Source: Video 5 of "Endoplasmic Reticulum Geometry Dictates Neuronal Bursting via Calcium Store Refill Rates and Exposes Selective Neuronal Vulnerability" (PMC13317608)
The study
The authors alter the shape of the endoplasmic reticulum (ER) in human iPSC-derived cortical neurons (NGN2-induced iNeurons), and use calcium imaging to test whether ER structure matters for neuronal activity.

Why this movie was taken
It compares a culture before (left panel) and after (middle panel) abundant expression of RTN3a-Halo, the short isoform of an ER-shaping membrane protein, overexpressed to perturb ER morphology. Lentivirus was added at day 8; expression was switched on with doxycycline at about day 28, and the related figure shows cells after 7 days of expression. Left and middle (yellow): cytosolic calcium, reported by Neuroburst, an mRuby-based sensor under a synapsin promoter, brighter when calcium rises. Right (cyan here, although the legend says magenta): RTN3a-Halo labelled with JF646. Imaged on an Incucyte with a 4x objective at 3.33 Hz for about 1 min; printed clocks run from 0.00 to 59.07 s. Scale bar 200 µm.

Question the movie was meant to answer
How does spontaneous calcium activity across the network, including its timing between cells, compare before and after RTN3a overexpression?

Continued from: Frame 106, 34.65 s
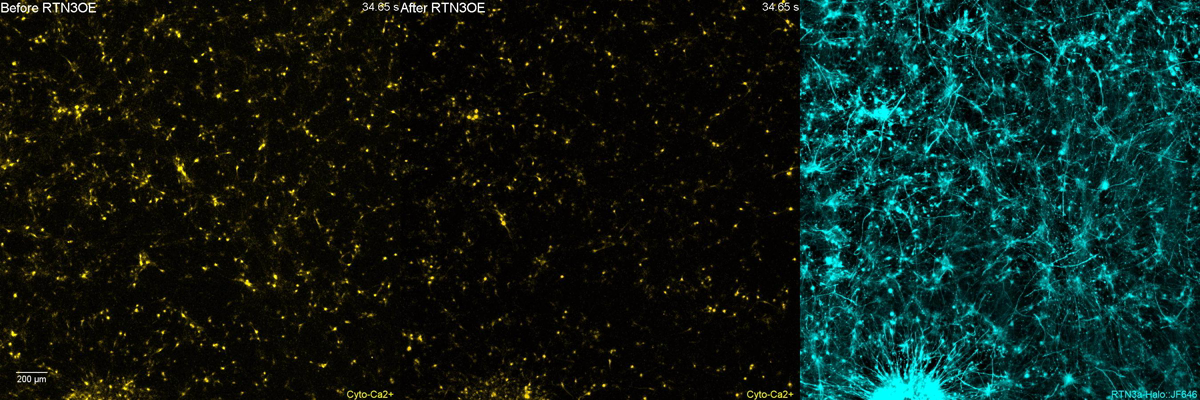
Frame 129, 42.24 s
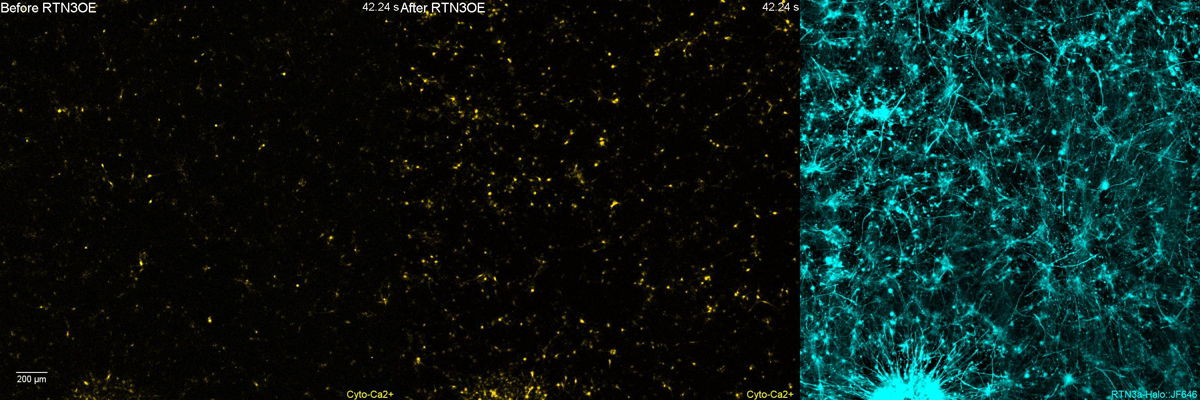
Before RTN3a expression, the neurons finish clearing the second burst and the network enters another quiet period. Calcium falls quickly to about 37.3 s, then levels off, reaching a dim baseline roughly 6 s after the peak, as it did after the first burst. A few somata keep signalling. By 40.9 to 42.2 s a small group with short neurite stretches lights up below the upper cluster, and the lower-left group that was active ahead of both earlier bursts switches on again. Firing has therefore restarted locally while wider transmission is probably still depressed, which supports the refractory explanation.

After expression, somata in the middle of the field join by about 36 s and many ease by 38.3 to 39.6 s. Others then brighten through 42.24 s, in the upper left, the middle and the lower right. The share of somata brightening in a given second rises only from about 13% near 38 s to 22% near 41.6 s, against more than 60% in a burst, and no continuous neurite mesh lights up. Independent firing alone could produce a swing of nearly this size, so it is weak evidence for shared synaptic drive.

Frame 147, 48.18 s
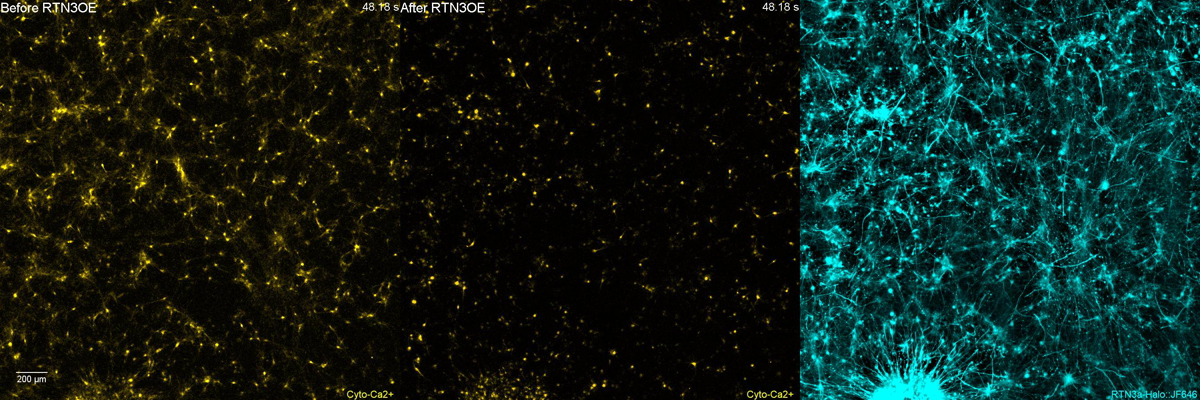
Before RTN3a expression, the neurons ignite a third field-wide burst, about 17.5 s after the second, so the network behaves like a slow relaxation oscillator: excitability recovers, local firing accumulates, then recurrent excitation takes over. The lower-left group, active since about 42 s, stays lit through the whole build-up, and the dense lower-edge cluster climbs beside it from about 43.5 s. The elongated bundle, the upper cluster and left-side groups follow from about 45 s, the left half slightly ahead of the right, and calcium jumps across the field by 48.18 s with both halves in step. The lower-left group and lower-edge cluster have now led all three bursts, so they may belong to a recurring initiation zone, although dense or bright cells could simply be easier to see.

After expression, somata in the middle and lower right ease from their level at 42.24 s. A lower-left group brightens near 45 s and the upper cluster near 46 to 47 s, then both ease. None of these local episodes becomes self-reinforcing, which supports a loss of coupling rather than silence.

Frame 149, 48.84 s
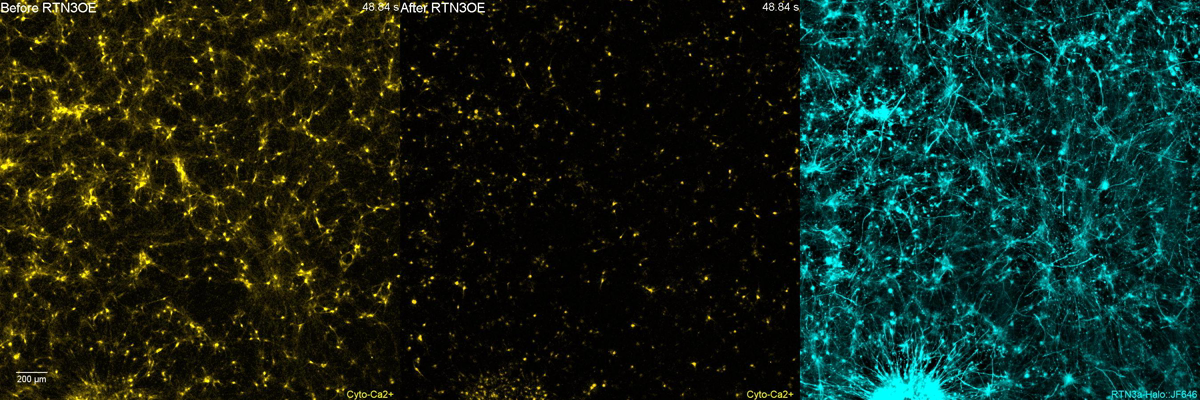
Before RTN3a expression, the neurons drive the third burst upward, so the level at 48.18 s was again only an early part of the jump. Calcium rises by similar steep steps at 48.51 and 48.84 s in somata and neurites across the field, a climb much like the second burst's. Such sustained growth fits recurrent excitation that is still reinforcing itself, with repeated spikes admitting calcium faster than pumps and SERCA remove it. The upper cluster, left-edge group and elongated bundle again become especially bright, which suggests that each burst engages the same circuit. Neurites in the left half remain the brightest, but the two halves now rise in step, so denser cells or more sensor on the left probably explain the difference.

After expression, a few somata in the middle and toward the lower right brighten slightly while some near the upper cluster ease. Overall about one soma in seven brightens and as many dim, so the network turns over without a shared rise.

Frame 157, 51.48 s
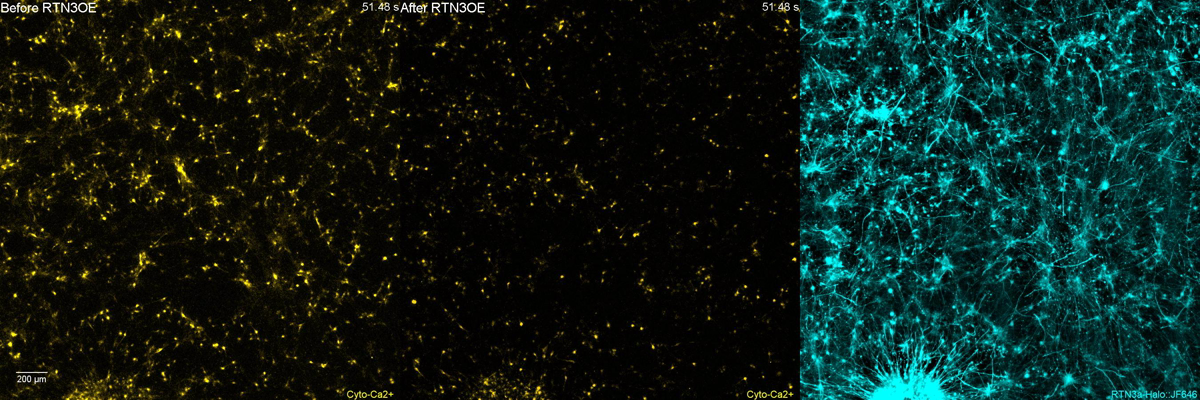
Before RTN3a expression, the neurons crest the third burst and leave it together. Calcium rises further to a peak near 49.5 s, eases by about 50.2 s, then falls across the whole field. By 51.48 s most of the fine neurite mesh has gone, while somata, the upper cluster and the elongated bundle remain bright. Three bursts with similar rise, crest and decay argue for a stable cycle: recurrent excitation drives each one, and activity-dependent brakes, probably synaptic depression and potassium currents, end it before extrusion and SERCA uptake lower calcium. The falling height of successive peaks is probably at least partly bleaching.

After expression, faint somata around the middle strengthen from about 49.8 s, and by 51.48 s a group with short neurite stretches there is clearly active, while the upper cluster fades. Across the field, more somata dim than brighten, so this is another local episode and not a wider build-up. Its cells may share some synaptic input, but nothing beyond them follows.

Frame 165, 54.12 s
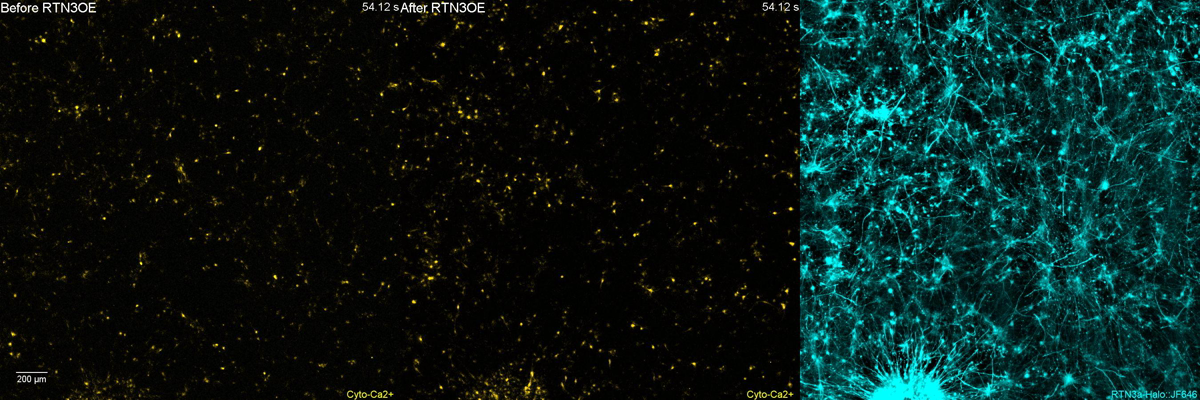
Before RTN3a expression, the neurons clear most of the third burst's calcium and return toward quiet. The fall is steep until about 52.5 s, then slows, leaving dim somata and a faint elongated bundle by 54.12 s, about 4.6 s after the peak. The mesh disappears first and no group reignites, so the third recovery repeats the first two. The slowing tail fits extrusion and SERCA uptake weakening as calcium approaches rest.

After expression, local groups light up one after another over 1 to 2 s. The group near the middle that was active at 51.48 s eases, while somata to its left, the upper cluster and part of the dense lower-edge cluster strengthen by about 52.5 to 53.1 s. A compact lower-left group then switches on by 53.8 s and brightens further. Slow synaptic relay could give such an order, but about a quarter of all somata brighten and a third dim over the same interval, so independent firing explains it as well. The groups overlap without the steep, field-wide rise of a burst.

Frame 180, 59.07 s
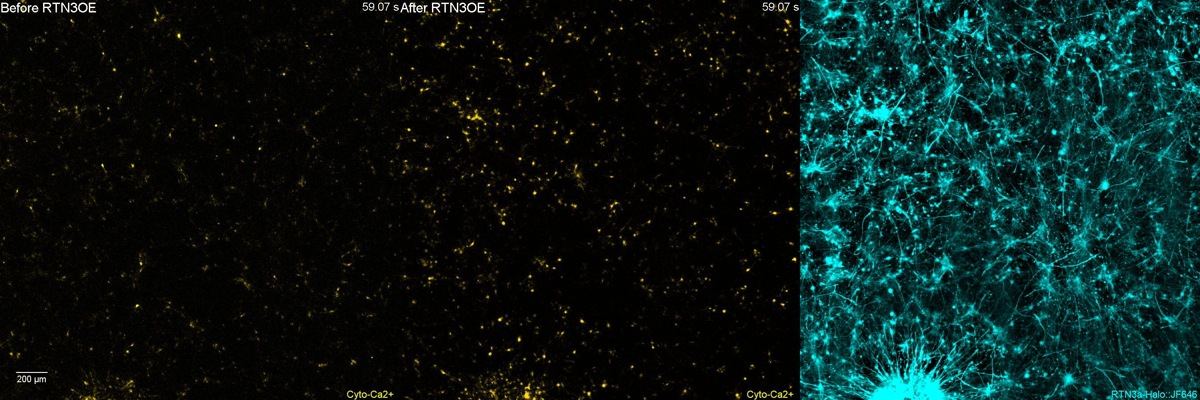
Before RTN3a expression, the neurons settle into a third quiet period. Calcium sinks to a dim baseline, with only isolated somata, such as one near the top, still bright. At about 9.6 s after the last peak, another burst is not yet due on a 17 to 19 s cycle.

After expression, local groups keep firing in turn. The compact group with processes below the upper cluster, active several times before, lights up by 54.78 s, peaks near 55.77 s and falls to about half over the next 2.5 s, so calcium entry and clearance still work despite the excess RTN3a. The lower-left group dims as the upper cluster and a group near the middle strengthen through 59.07 s, with nearby neurites.

Across the minute, three field-wide bursts gave way to continuous, largely independent firing: nearly every detected soma still shows transients, but any two are on average uncorrelated. This fits loss of effective synaptic coupling, perhaps through altered ER calcium handling or presynaptic release, but the culture is also older and no age-matched control is shown.

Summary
These NGN2 neurons excite one another through glutamatergic synapses. Spikes admit calcium, which Neuroburst reports, and pumps, exchangers and SERCA then clear it. Before RTN3a-Halo expression, scattered firing built over several seconds into three field-wide bursts, half-risen at about 12.3, 30.9 and 48.3 s and peaking near 13.5, 32.0 and 49.5 s. A lower-left group and the dense lower-edge cluster led each build-up, but the steep jump reached the whole field together. Somata and the neurite mesh rose together, then the mesh faded before the dense clusters. Calcium neared a dim baseline about 6 s after each peak. Recurrent excitation probably ignited each burst; synaptic depression and slow potassium currents, which end bursts in models of such networks [PMC11589196], probably stopped it.

After expression, nearly every detected soma still produced transients, typically 2 to 3 s wide, but out of step with one another. In any second 13 to 23% of somata brightened, against about 4% in the quiet periods before expression and over 60% in a burst. There was no lit mesh and no burst. RTN3a-Halo fills somata and neurites throughout; its panel is a single still image and says nothing about ER dynamics.

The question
Before expression, neurons fired together in three bursts 17.5 to 18.5 s apart, separated by near silence; two somata were correlated at about 0.7 at any distance. After expression, activity was continuous and that correlation fell to about zero, even between cells 100 to 200 µm apart. Summed activity barely exceeded what independent firing would give, with only a slight swell near 21 s. Compare 13.20 and 31.35 s, when the "before" network is bursting and the "after" network is patchy, with 24.09 and 42.24 s, when "before" is quiet and "after" is active.

The movie clearly shows lost network-wide synchrony in this field, but only partly answers whether RTN3a caused it. It shows one field for one minute per condition, about a week or more apart, without an age-matched or Halo-only control. Companion movies make an ER cause plausible: emptying ER calcium with CPA abolishes the bursts and washout restores them, and a sparsely labelled RTN3a neuron shows little of the rise its neighbours make in four bursts. Differing sensor levels and bleaching prevent comparison of absolute calcium, and 0.3 s frames hide fast timing.

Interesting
1. The neurons are uncoupled, not silenced. Somata with more RTN3a-Halo are, if anything, slightly more active here, whereas the sparsely expressing neuron in the companion movie stays almost flat. Its flatness may therefore mean failure to join network drive, with a different kind of activity here. Moderate confidence for the uncoupling, low for the reason. Test with paired recordings or optogenetic stimulation of single cells, and with glutamate-receptor block in both conditions.

2. Before expression, the lower-left group and lower-edge cluster lead all three bursts by seconds, and the elongated bundle joins early in the second and third. They may form an initiation zone. Moderate confidence for the order, low for cause, because dense cells are easier to see. Test with faster imaging and onset maps, then local silencing.

3. After expression, somata signal without the continuous neurite mesh. Too few neurons may fire together to light it, calcium entry in neurites may be reduced, or some transients may be ER release and not spikes. The absence is clear, the cause is not. Test with voltage recording during transients, and by imaging axonal and ER calcium at high magnification against Halo-only neurons of the same age.

